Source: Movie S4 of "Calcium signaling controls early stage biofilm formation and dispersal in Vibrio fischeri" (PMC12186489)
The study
The authors adapt a time-lapse microscopy assay to follow biofilm formation and dispersal by the squid symbiont V. fischeri on glass, and test which genetic and environmental factors affect them.

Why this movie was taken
To test the role of autoinducers, the secreted molecules of quorum sensing. Left panel: wild-type strain ES114. Right panel (labelled luxI FS ΔainS luxS): a mutant of ES114 that cannot make the three known autoinducers (FS = frameshift). Diluted bacteria were left to attach to borosilicate glass for 1 h, washed three times and given fresh tTBS medium with 10 mM calcium chloride, at 25°C; calcium was present from inoculation. Imaging began 45 min after the medium change. Differential interference contrast (DIC), 40x air objective; no fluorescent marker, grey levels only show cell relief. One image every 5 min for 10 h (121 frames); no clock or scale bar is visible in the frames supplied. Panels in the matching figure are 46 µm wide; the movie panels are probably the same, but this is not stated.

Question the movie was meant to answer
Does losing the three autoinducers change how the bacteria behave on the glass over time, compared with wild type?

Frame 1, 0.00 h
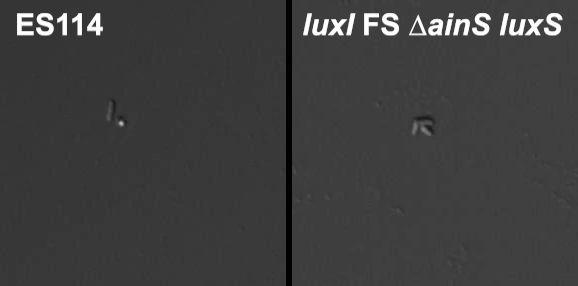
Vibrio fischeri is founding a biofilm on glass, and both strains are at the earliest stage, with a few attached cells and no colony. In ES114 one rod lies flat beside a compact bright body, probably a second cell standing on its pole. The autoinducer mutant has about three short rods touching at angles. They are still there 45 min after three washes, so they are probably firmly held, although a cell could have settled since. The mutant evidently needs none of its own signals to attach.

From other work, calcium raises c-di-GMP and cellulose-dependent biofilm in V. fischeri (PMC8576532). What holds these first cells is less clear: in the same study's movies, mutants lacking SYP polysaccharide, cellulose, the adhesin LapV, or all three still attach and cluster. Biofilms can later disperse, with cells released to swim away. Each cell normally also secretes autoinducers: LuxI and AinS make two acyl-homoserine lactones, and LuxS makes AI-2. As cells accumulate, these signals build up and change gene expression. In V. fischeri they raise LitR, which represses cellulose genes and indirectly promotes shedding of LapV (PMC12369385); in V. cholerae, too, high signal levels favour dispersal (PMC6872173).

The mutant should behave as if always at low density. The comparison therefore tests whether growth, cohesion or release depends on these signals. With so few cells in fresh medium, little autoinducer has probably accumulated even in wild type, so any difference would be expected later. The mutant's slightly larger founding group matters when comparing sizes.

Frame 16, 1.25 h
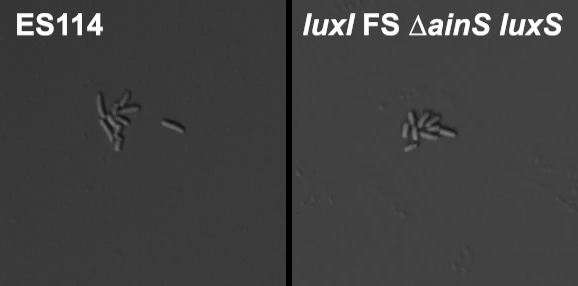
Both strains are now turning founders into clonal microcolonies by growth and division, with daughters staying attached. ES114 has gone from two cells to about nine in its cluster, and the mutant from about three to ten. That is roughly two doublings, or one every 35–45 min, so early growth does not visibly need autoinducers; the counts are too rough to rank the strains.

The bright ES114 body was indeed a cell standing on its pole: a second body emerged beside it and lay down as a rod, and the upright cell later tipped over. Daughters pivot and splay rather than staying end to end, probably because elongation pushes on cells held by adhesive contacts, perhaps with some early matrix. Both clusters remain essentially a single layer.

A lone rod appeared near the ES114 cluster after 1.00 h. It may have settled from the medium or left the cluster; one cell is not evidence of dispersal.

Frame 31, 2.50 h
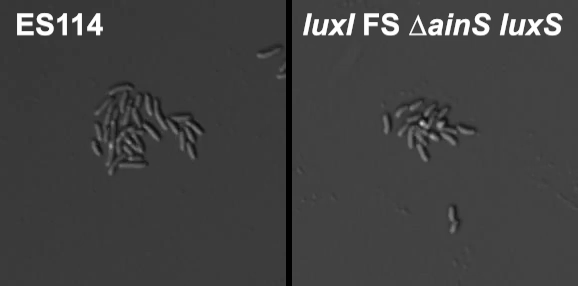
Both strains are expanding by division on the glass, but net gain now seems to lag behind division. In ES114 the lone rod elongated, divided by 1.67 h and left about seven cells by 2.50 h, suggesting a division every 25–30 min, faster than my earlier estimate. Its progeny bridged to the main cluster by 2.08 h, so I should no longer call this patch clonal. The original cluster rose only from about nine to 25–30 cells, and the mutant's from ten to roughly 18–20. Some daughters are probably leaving or are hidden on end, although neighbours could have inflated the lone rod's count.

ES114 mostly spreads flat as a loose, angled mesh. The mutant stays smaller, with bright central cells probably tilted or upright, as growth pushes against attached neighbours.

New cells appear at the edge of the ES114 field, and a rod near the mutant has become a pair, so both surfaces still gain cells. One founder group per strain cannot tie the size difference to autoinducers.

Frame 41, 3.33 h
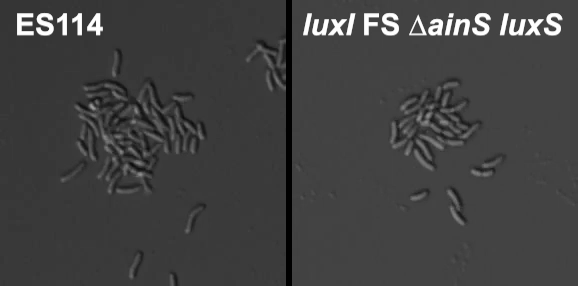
Both strains are growing on the glass while exchanging single cells with the medium, which supports my suspicion that some daughters leave. In the mutant, a rod beside the cluster lengthened, was short by 2.92 h (probably after dividing and losing a daughter), then swivelled, blurred out of focus at 3.17 h and was gone by 3.33 h: a detachment caught in progress. In ES114, an isolated rod that landed by 2.67 h looked like a pair at 2.92 h, but only one cell remained at 3.08 h. Release at this stage therefore needs no autoinducers; a loosened adhesive contact or swimming could explain it.

Retention still wins. ES114's merged patch roughly doubles to about 60 cells, filling the gap between its two lineages, with cells starting to overlap in the centre. The mutant cluster reaches only about 25–30. Arrivals blur both counts, and neither colony is dispersing as a whole. The difference could reflect founders, recruitment or weaker retention of daughters.

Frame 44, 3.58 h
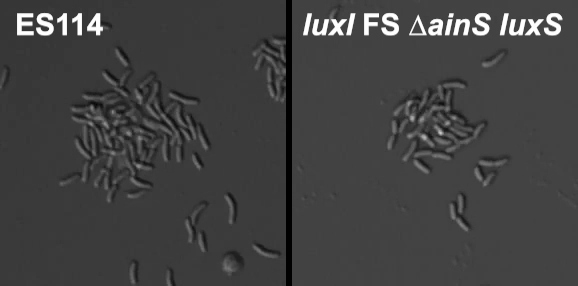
Both colonies are reshuffling and shedding cells while continuing to divide, so adhesion looks dynamic rather than locked. In ES114, four parallel rods held along the patch's outer edge are down to two by 3.50 h, while a nearby rod swings crosswise and a separate one lies just beyond the edge at 3.58 h. Interior rods change angle within five minutes, too abruptly for elongation alone; weak contacts, flagellar motion or neighbours leaving probably contribute. The patch spreads slightly and its outskirts loosen, but it is not dispersing as a whole.

ES114's outskirts also gain cells: a lone rod divides and several rods land. A sphere nearly as wide as a rod is long arrives by 3.42 h, perhaps a wall-damaged cell, but its identity is unclear.

The mutant exchanges cells too: a lone rod disappears by 3.42 h as another lands. Both satellite pairs become trios, consistent with division, while the main cluster stays near 30 with more bright, probably upright cells centrally. Growth and exchange thus continue without autoinducers.

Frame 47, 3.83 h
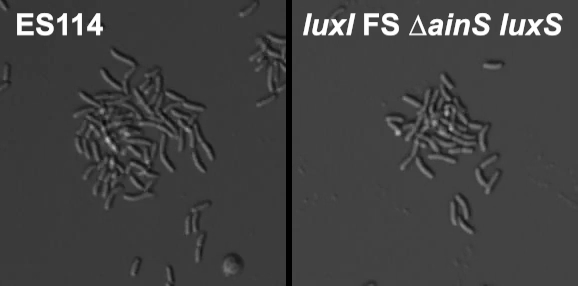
Division now hands one daughter back to the medium in some lineages and keeps both in others. In the mutant, a lone bent rod divides by 3.75 h into two slightly offset cells, and one is gone by 3.83 h. This strengthens the case for daughter loss without autoinducers. The retained daughter may keep most of the parental adhesive contact, but no marker shows that.

ES114 makes both choices. A rod on the patch's edge divides by 3.67 h and its daughters stay end to end, and the satellite trio becomes about five cells, consistent with near-synchronous division. Meanwhile, an isolated curved rod vanishes by 3.67 h and several cells land only briefly. Rods at the patch margin lengthen visibly, so growth remains fast, but the patch barely widens: cells crowd and overlap on one side while a gap opens between its two lobes.

The mutant cluster also stays compact, its edge rods swinging outward around a crowded centre. Neither strain is dispersing collectively.

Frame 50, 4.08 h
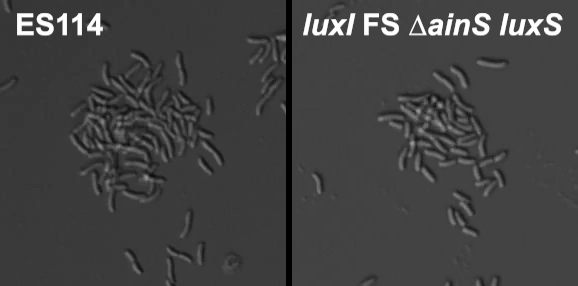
The two strains' satellite groups now fare differently. ES114's group of about five daughters breaks up, losing its outermost rod by 3.92 h and others by 4.00 h, leaving only two or three cells there. Division had therefore not secured them. In the mutant, three satellite cells become about five by division and stay, while the other satellite comes into contact with the enlarging cluster. This small sample cannot show that autoinducers drive release, and turnover continues in the mutant too: a rod beside its lone cell is gone five minutes later.

ES114's main patch still gains cells, with curved, near-parallel rods now filling much of the gap between its lobes. Elongating cells probably align as they push past neighbours. The mutant cluster also widens, its cells lying more openly on the glass.

ES114's sphere abruptly shrinks and loses relief at 4.08 h while nearby rods stay sharp. It has probably lysed or collapsed, strengthening the idea of a wall-damaged cell.

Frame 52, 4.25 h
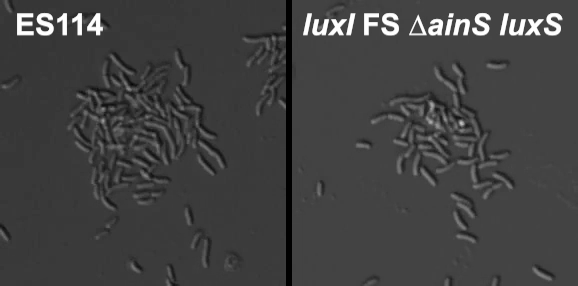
Both strains keep shedding a daughter at division. The mutant's lone rod that divided at 3.75 h has regrown to full length and is abruptly back to half by 4.17 h. One cell thus seems to have released two daughters about 25 min apart, consistent with fast division and one sibling holding the adhesive contact. The half that stays is on the opposite side from the one kept before, so the holding contact may not sit at one fixed pole. A second bent mutant rod, which had just landed by 4.08 h, becomes two by 4.17 h, and only one remains at 4.25 h. A short cell appears beside the cluster, possibly a released daughter. Two ES114 satellites likewise shorten abruptly by 4.17 h, so this pathway runs with or without autoinducers.

The mutant's five-cell satellite falls to about four, weakening the contrast I drew earlier with ES114's satellite.

ES114's main patch stays cohesive while its rods reorganize: the gap between its lobes fills further, and long curved rods at the border give way to stacked short ones, suggesting division plus pivoting. Their soft outlines suggest movement or lifting from the glass. The mutant also retains most cells, its edge rods lengthening outward.

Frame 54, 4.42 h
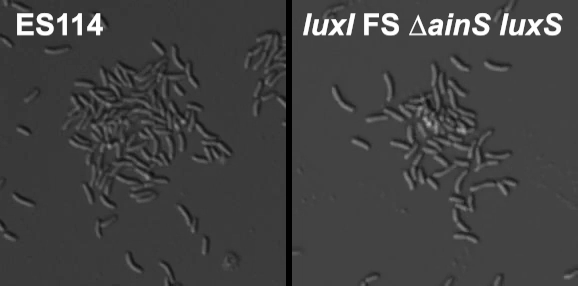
Both colonies pass through another round of division, and the daughters fan outward instead of staying in line. In ES114, two long rods on the patch's outer flank are replaced by a fan of about five short cells. Division probably supplies most of them, though a landing cell could have joined. In the mutant, rods on the cluster's outer edge split into short daughters by 4.42 h, while an end-to-end pair of long rods along its margin breaks up and one curved rod ends up pointing outward. The satellite, about five cells again, now nearly touches the enlarging cluster. Its centre stays crowded with bright, probably tilted cells.

Retention differs between lone mutant cells. The rod that has twice lost a daughter keeps its place and lengthens again, so its hold on the glass outlasts two divisions. The remaining daughter of the newly landed bent rod, by contrast, is gone by 4.33 h, and another lone mutant rod also leaves. In ES114, about four rods appear on open glass by 4.42 h. Exchange with the medium remains brisk in both strains, and neither disperses collectively.

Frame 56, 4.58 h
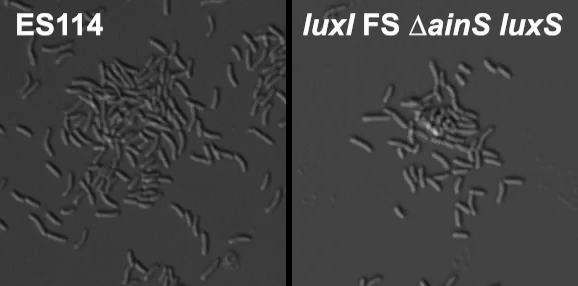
The strains now differ in recruitment: ES114's glass is gaining cells faster than division alone could supply, while the mutant's stays sparse. Within ten minutes roughly fifteen or more rods appear on open glass around the ES114 patch, and a few rods at the field's lower edge become a small group. Many of these cells probably settle from the medium or leave nearby clusters. The main patch is not dissolving to supply them: it stays crowded, with short daughters stacking on its lower flank. Autoinducers might affect this traffic, but a denser swimming population nearby would look the same.

The mutant divides briskly yet gains little. Two lone rods divide and keep both daughters, including the one that had twice lost a sibling, so release at division is not a fixed property of a lineage. Another lone rod is left at half its length. A marginal rod divides by 4.50 h, and its outer daughter is gone by 4.58 h. A curved rod lands beside the cluster and leaves within the same interval. The crowded centre now shows small rounded outlines, supporting the idea of cells standing on end.

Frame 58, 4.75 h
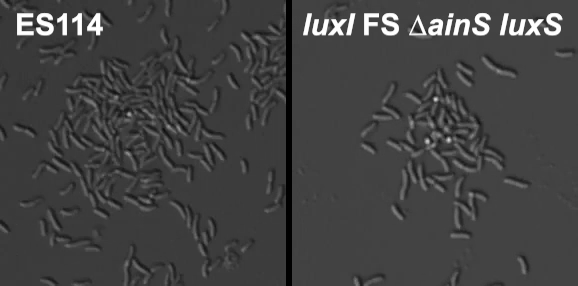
The mutant's crowded core is relaxing into a flatter layer, so cells that had piled up are finding room on the glass. The overlapping bright centre at 4.58 h becomes mostly separate, flat rods by 4.75 h, with three compact bright bodies, probably upright cells, standing among them. Growth at the margin probably pushes neighbours apart, and tilted cells then tip over or leave; a slight focus change may sharpen the effect, since ES114 also gains a bright spot. The cluster loosens without dissolving.

Division continues in step with turnover. A constricted lone mutant rod splits by 4.75 h, and both daughters stay but swing to a steep angle. By contrast, one cell of an angled pair is gone by 4.67 h.

ES114's patch broadens, its long flank rods giving way to short, splayed cells as small gaps open inside. Its cells now cover nearly half the field, the most so far. Some outlying rods vanish while others appear, but arrivals still outnumber departures, so the earlier surge has slowed rather than stopped.

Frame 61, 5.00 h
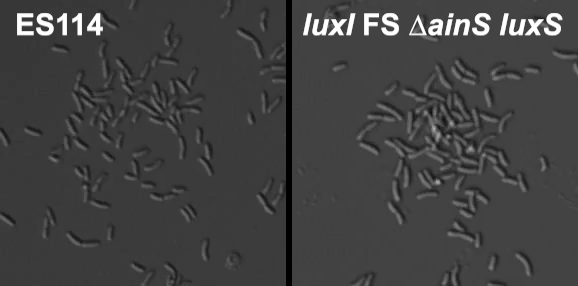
ES114 has begun collective dispersal, with cells leaving the glass far faster than division replaces them. In 15 minutes its patch loses well over half its cells. The steepest loss comes by 4.83 h, when the crowded interior opens into bare glass, and thinning continues through 5.00 h. The neighbouring wild-type cluster empties over the same period, so the trigger is probably a shared cue in the medium rather than local crowding. Many remaining rods keep their positions, so cells seem to let go individually rather than the patch peeling off as a sheet.

The mutant does the opposite: its cluster widens and gains cells, with overlapping, tilted cells again crowding its centre, so the flattening I described was temporary.

This would fit autoinducers reaching a threshold that promotes release, since LitR activates the phosphodiesterase PdeV and so favours cleavage of LapV (PMC12369385). But cleavage cannot be the whole story: in the same study's movies, cells without LapG, the protease in this route, or without LapV disperse at similar times. Oxygen or nutrient depletion in the denser wild-type population remains possible; the mutant could also simply disperse later.

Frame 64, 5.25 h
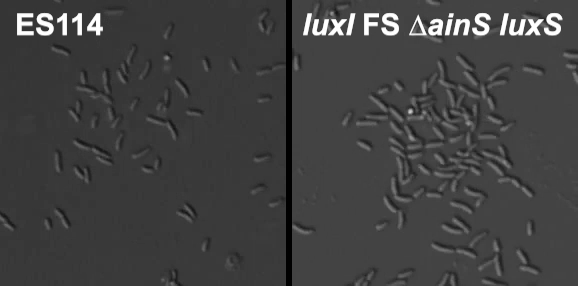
ES114 continues to disperse: its patch loses roughly another half of its cells in 15 minutes, leaving isolated rods and small groups on mostly bare glass. The order is patchy. A fan of closely packed rods holds until 5.17 h, then drops to a few by 5.25 h, while other rods barely move. Cells thus still seem to release individually or in small groups, as their own adhesive contacts fail. A few become compact and bright, probably tipping onto a pole; one such body soon disappears, another stays, so tipping may precede release but need not. Faint blurred rods are probably cells passing above the glass.

The mutant retains about the same number of cells or slightly more, and its outskirts fill. Its jumbled core flattens again into separate rods with gaps, leaving one bright, probably upright cell. Spreading and some loss could both contribute. ES114's interior also opened first, so this could be early dispersal, but no net decline shows it yet.

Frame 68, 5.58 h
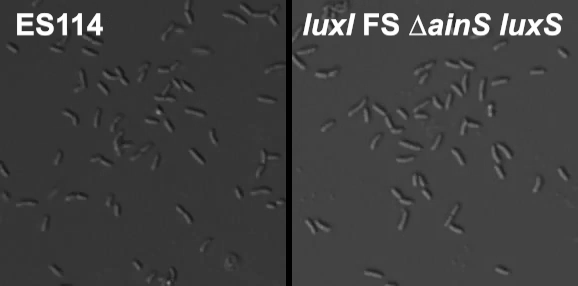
The autoinducer mutant now disperses collectively, so V. fischeri can launch dispersal without its three known autoinducers. Its cluster loses roughly half its cells between 5.25 and 5.33 h, mostly from the crowded interior, then thins more slowly until about 5.50 h. Bare glass and compact bright bodies, probably cells tipping onto a pole, replace the packed core. Three rods lying side by side vanish together by 5.50 h, while a nearby trio stays put, so release still varies from cell to cell.

I should withdraw the autoinducer threshold as a necessary trigger; the loosened core at 5.25 h was probably the prelude. The mutant lags ES114 by about 30 min, but this is within the wild type's own spread: ES114 in four other movies of the study starts to disperse between about 4.8 and 5.4 h. The lag therefore need not reflect signalling. Falling oxygen or nutrients could act in both strains, by a release route that does not depend on LapV cleavage alone.

ES114's steep loss has ended, with arrivals and division roughly offsetting departures. Remaining mutant rods also divide by 5.58 h, so growth continues through dispersal.

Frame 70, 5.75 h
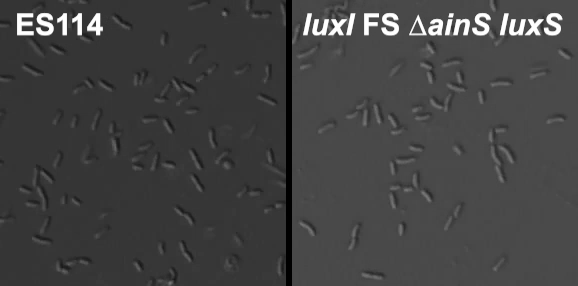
ES114 is regaining cells on the glass after its dispersal, and many are new arrivals rather than daughters. Its count stays roughly level until 5.67 h, then rises by perhaps a third by 5.75 h. A splayed group of about five rods occupies a spot beside the patch where only one or two cells lay five minutes earlier, too fast for division alone. Released or swimming cells can evidently still settle, so dispersal has not abolished attachment, though these contacts may be brief. A round body also lands beside a rod, perhaps another wall-damaged cell.

The mutant drifts slightly downward as exchange continues. A compact upright cell shrinks to a bright dot by 5.67 h and is gone by 5.75 h, again consistent with tipping before release. A long rod beside it is left at half its length, probably after dividing and losing a daughter, and an angled pair leaves together. A neighbouring trio holds firm and gains two short cells at its end, more likely by landing than by division.

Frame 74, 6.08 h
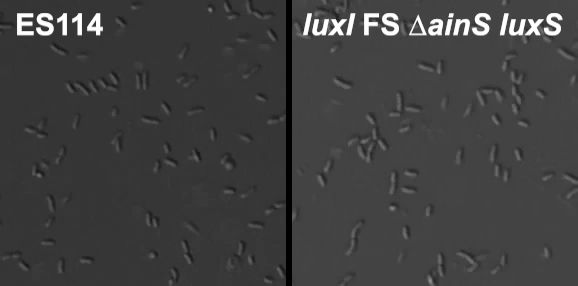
Both strains have settled into a fast-exchange state after dispersal, with small groups forming and dissolving on the glass within minutes. In the mutant, arrivals now outpace losses, and its count rises modestly by 5.92 h. One knot near the old cluster goes from about three cells at 5.83 h to eight or nine by 6.00 h, too fast for division alone, then drops to about three by 6.08 h. These cells evidently attach without becoming locked in place, and recruitment needs no autoinducers. The mutant trio I described as firm breaks up by 5.92 h, while a constricted rod nearby lengthens in place as a bent end-to-end pair.

ES114 loses a few cells overall. Its splayed group of recruits largely scatters by 5.83 h, supporting brief contacts. Yet a row of about six side-by-side rods assembles and lasts to 6.08 h, beside a pair that becomes three, probably through both landing and division. Swimming cells are probably now abundant, but matrix or adhesin production may remain low. Neither strain is rebuilding a compact colony.

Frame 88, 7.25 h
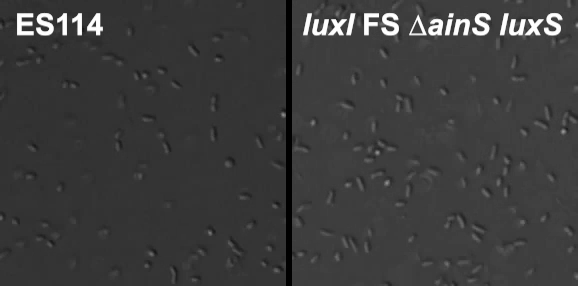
Cells of both strains are getting shorter, which suggests reductive division: cells keep dividing while elongation slows, as bacteria commonly do when nutrients or oxygen run low. ES114 changes first, with many stubby cells by about 6.67 h; the mutant still has long rods then but is mostly short by 7.08–7.25 h. This lag matches its later dispersal and strengthens the case for a shared growth-linked cue, reached later in a sparser mutant culture. No measurement shows depletion, and autoinducers could still shift the timing.

The mutant's attached count rises by roughly half until 6.67 h, then levels off. Its long bent pair gives way to a fan of about six or more rods by 6.67 h, probably through division plus landing, but the fan has largely scattered by 7.08 h.

ES114 drifts slightly downward, its side-by-side row dwindling to a pair. Its round body, perhaps wall-damaged, persists throughout.

Most groups are short-lived, yet a minority of cells holds on in both strains. In ES114 two bright, probably upright cells near the old row keep their places from about 6.50 h, and in the mutant a small group around another such cell, present by 6.83 h, is still there at 7.25 h.

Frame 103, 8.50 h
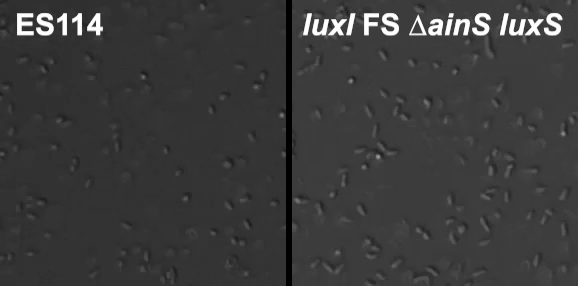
Both strains have reached a near-steady state, with attached numbers roughly level as exchange with the medium continues and growth appears to slow. In the mutant, one rod lengthens slightly, constricts by about 8.00 h and splits by 8.08 h, and its daughters stay short. A neighbouring short rod keeps its place for the whole 75 min with little net lengthening, though a division with daughter loss could be missed. Earlier lineages divided every 25–30 min. ES114's cells look stubbier still, consistent with continued reductive division, probably under nutrient or oxygen limitation.

Some cells stay put amid the exchange: the mutant rods around the bright, probably upright cell persist throughout, and so do a few short ES114 rods. Strong adhesion seems confined to a minority in both strains.

A filament several cells long lands on ES114's glass at 7.42 h, beside one of these fixed rods. It arrived too suddenly to have grown there. Its outer segment is gone by 8.17 h, while an inner segment stays until 8.33 h and is gone by 8.42 h, so it was probably a chain of cells that had failed to separate rather than one long cell.

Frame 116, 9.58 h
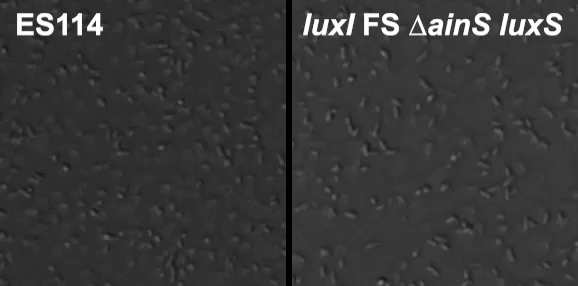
ES114 is leaving the near-steady state I described at 8.50 h: cells crowd back toward the glass, with its visible count roughly doubling or more between 8.83 and 9.25 h, then staying high. Attached cells could not divide fast enough to supply this, so most probably come from a dense swimming or settling population. Few keep their positions over ten minutes, and many have soft outlines, so they are probably passing just above the glass or touching briefly; a slight focus shift could add to the count. The cells remain stubby and no compact colony forms, so this is not clear biofilm regrowth.

The mutant fluctuates with a smaller rise, its rods still longer, consistent with a culture that is sparser or lags in growth, although an autoinducer effect remains possible. A V-shaped mutant pair and the rod beside it hold their places throughout with little net lengthening, while small groups around them form and scatter. This again suggests firm adhesion in a minority, without autoinducers.

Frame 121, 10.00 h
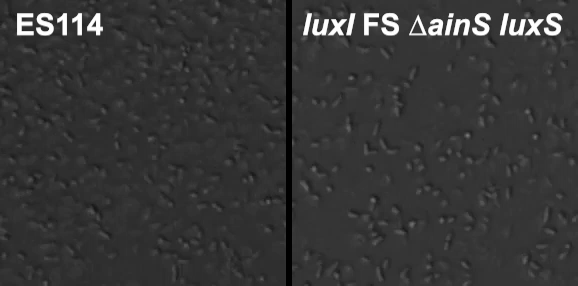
ES114 cells crowd still more densely near the glass, while the mutant keeps a sparser exchanging population and still builds no colony. By 9.83 h, many more soft-edged wild-type bodies fill the space between sharper rods, and the crowding lasts to 10.00 h. Most are probably unattached cells just above the surface, as positions reshuffle within five minutes; a slight focus shift could contribute.

One short ES114 rod nevertheless keeps its place throughout, so a firmly attached minority remains in wild type. In the mutant, the V-shaped pair and neighbouring rod again hold without clear lengthening, while a loose group of about eight to ten cells assembles nearby between 9.92 and 10.00 h, too fast for division.

Over the whole movie, both strains attach, grow and disperse, so none of these steps strictly requires the three autoinducers. The mutant's roughly 30 min lag and smaller colony fall within the range ES114 shows in the study's other movies, so they are more simply read as ordinary variation in growth and starting density than as a signalling effect; one field per strain cannot exclude a small one.

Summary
*Vibrio fischeri* builds an early biofilm by holding dividing cells on glass, then releases them. From two or three founders, both strains grew into mostly single-layered clusters with crowded centres. Some lineages divided every 25–30 min, but daughters also left and swimming cells landed, so growth was never purely clonal. By 4.75 h ES114 covered nearly half its field and the mutant about a quarter.

ES114 dispersed from about 4.83 h, its interior opening first, and was mostly bare by 5.25 h; a neighbouring cluster emptied too. The mutant widened until about 5.25 h, then lost roughly half its cells by 5.33 h and thinned until 5.50 h. Cells let go singly or in small groups, probably as adhesive contacts failed.

Afterwards cells kept landing and leaving without rebuilding compact colonies. They became shorter, ES114 by about 6.67 h and the mutant by 7.25 h, suggesting slower growth with continued division. From 9.25 h ES114 crowded near the surface, probably largely as unattached cells.

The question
Mostly answered. The mutant attaches (0.00 h), forms a cluster (3.83–4.75 h) and disperses (5.25–5.58 h), so none of these steps strictly requires the three autoinducers. This is the clear part, and it argues against accumulation of these signals as an essential dispersal trigger.

The mutant stayed smaller and dispersed about 30 min later, but both differences lie within the wild type's own range: in four other movies of the study ES114 starts to disperse between about 4.8 and 5.4 h, from colonies covering about 28–51% of the field against the mutant's 33%. Founder number, recruitment, growth or culture density could explain them. A small tuning effect of signalling is not excluded, nor is one behind the mutant's fewer cells near the glass at 10.00 h; replicate fields with matched densities would be needed. Matrix and signal levels were not visible.

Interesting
First, division often released one daughter while its sibling stayed. One mutant cell did so twice, about 25 min apart (3.75–4.17 h), keeping opposite halves, then kept both daughters at its next division (4.50–4.58 h). Adhesive contacts may be inherited unequally, but not by a fixed rule. I am fairly sure of the losses, less of the mechanism. Faster imaging with labelled adhesins and lineage tracking would test it.

Second, ES114's separate clusters emptied together, and its cells later shortened before the mutant's. A shared, growth-linked cue such as oxygen or nutrient depletion could drive both changes. The timing is fairly clear, the cue speculative. In the study's other movies, cells without the protease LapG or the adhesin LapV disperse at similar times, so cleavage of LapV is not needed, while chelating calcium empties an ES114 cluster within a few frames, so loss of a calcium-dependent bond is a candidate. Oxygen measurements, and flow or medium exchange at different cell densities, would test the cue.

Third, in both strains a few cells held their places for an hour or more while neighbours came and went (6.50–10.00 h). They may keep more adhesin or higher c-di-GMP, or have lost motility. I am fairly sure of the persistence, unsure of the cause. Single-cell c-di-GMP and adhesin reporters, compared with residence time, would distinguish these.

